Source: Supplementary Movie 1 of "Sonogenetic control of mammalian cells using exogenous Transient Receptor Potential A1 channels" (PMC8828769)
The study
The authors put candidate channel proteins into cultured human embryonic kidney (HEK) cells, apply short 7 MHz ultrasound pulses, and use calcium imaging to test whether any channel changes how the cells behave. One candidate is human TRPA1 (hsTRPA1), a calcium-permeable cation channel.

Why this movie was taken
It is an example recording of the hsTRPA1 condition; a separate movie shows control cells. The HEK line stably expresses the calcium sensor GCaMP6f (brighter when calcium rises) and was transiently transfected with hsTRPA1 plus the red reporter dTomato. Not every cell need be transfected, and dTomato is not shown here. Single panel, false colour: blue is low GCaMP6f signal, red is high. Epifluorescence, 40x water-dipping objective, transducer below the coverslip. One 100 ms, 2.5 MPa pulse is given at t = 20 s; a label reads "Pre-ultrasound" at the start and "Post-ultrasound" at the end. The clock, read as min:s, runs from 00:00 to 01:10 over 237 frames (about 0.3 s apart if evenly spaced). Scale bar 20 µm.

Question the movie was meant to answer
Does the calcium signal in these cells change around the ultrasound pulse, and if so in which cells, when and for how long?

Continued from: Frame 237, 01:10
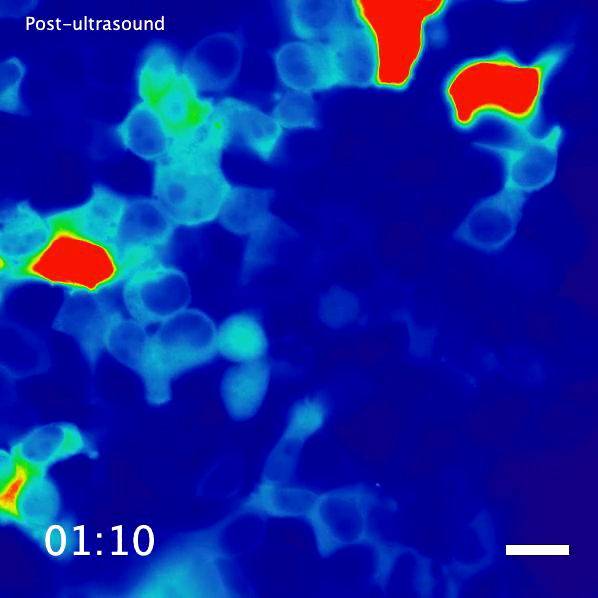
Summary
HEK cells keep cytosolic calcium low by pumping it out and into stores. Opening TRPA1, tearing the membrane or releasing stores can overcome those pumps, and GCaMP6f reports the result. Before the label changed at 00:02 most cells were quiet, but a bulb beside the upper-right cluster and one left-cluster cell were already creeping up. At the label change, out-of-focus material was displaced and the field brightened optically for about 3 s. From about 0.6 s later a wave ran down a thin process into an upper-right cell, which was fully loaded by 00:04 with its neighbour following. A left-cluster cell fired from 00:05, with a front crossing it in about a second. Two weakly labelled central cells and a dim upper-left edge cell gave transients of about 9 to 15 s from 00:08 to 00:10. An upper-cluster cell ramped from 00:15, paused, then filled by 00:43; the strip above it filled by 01:10. Further cells joined at 00:25, 00:38 and about 00:50. The bodies of the upper-right pair and left-cluster cell never visibly recovered, and most cells stayed near baseline.

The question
Calcium rises strongly after 00:02 in a minority of cells: the upper-right pair (00:03 to 00:08), the left-cluster cell (00:05 to 00:08), the upper-cluster cell (00:15 to 00:43), the lower-left cell (from 00:38, steeply at 00:52) and several dimmer ones. Responses last from about 9 s to over a minute, with true peaks hidden by saturation. No cell body responds with the label change itself; the first process does so within about 0.6 s and its body after more than a second. The stated pulse time of 20 s does not match either clock, but the label, the displaced material and the control's label all point to 00:02. The control recording, given the same pulse, shows no comparable rise in any cell over 70 s, so TRPA1 most likely makes the difference. That is one field each, with two seconds of baseline and two slow rises already under way, so how many responses the pulse itself caused remains unproven.

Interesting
1. Some cells clear calcium within 9 to 15 s, while others stay off scale to the end. In the first responder, the far bulb returns to its starting level by about 00:50 while the body stays saturated. Lasting TRPA1 current or membrane injury could explain the overload. The difference is clear; its cause is uncertain. Propidium iodide, a TRPA1 blocker added after onset and a lower-affinity sensor would help separate them.

2. The first two large responses start where signal was already rising or standing high, and both spread as waves at about 15 µm per second. The pulse may tip cells that TRPA1 leak has already brought close to a store-release threshold. I am confident of the waves, less so of the small early rises. A longer baseline, sham pulses in TRPA1 cells and store depletion would test this.

3. At the label change, glow also clears from over the central cluster's lower cell, exposing its nucleus, so overlying material was displaced there too. The lower-edge glow that appears by 00:10 slides about 10 µm before it stops, so it is more likely such material resettling than a calcium response. My confidence is good for displacement, moderate for resettling. Z-stacks and a calcium-insensitive marker would test this.

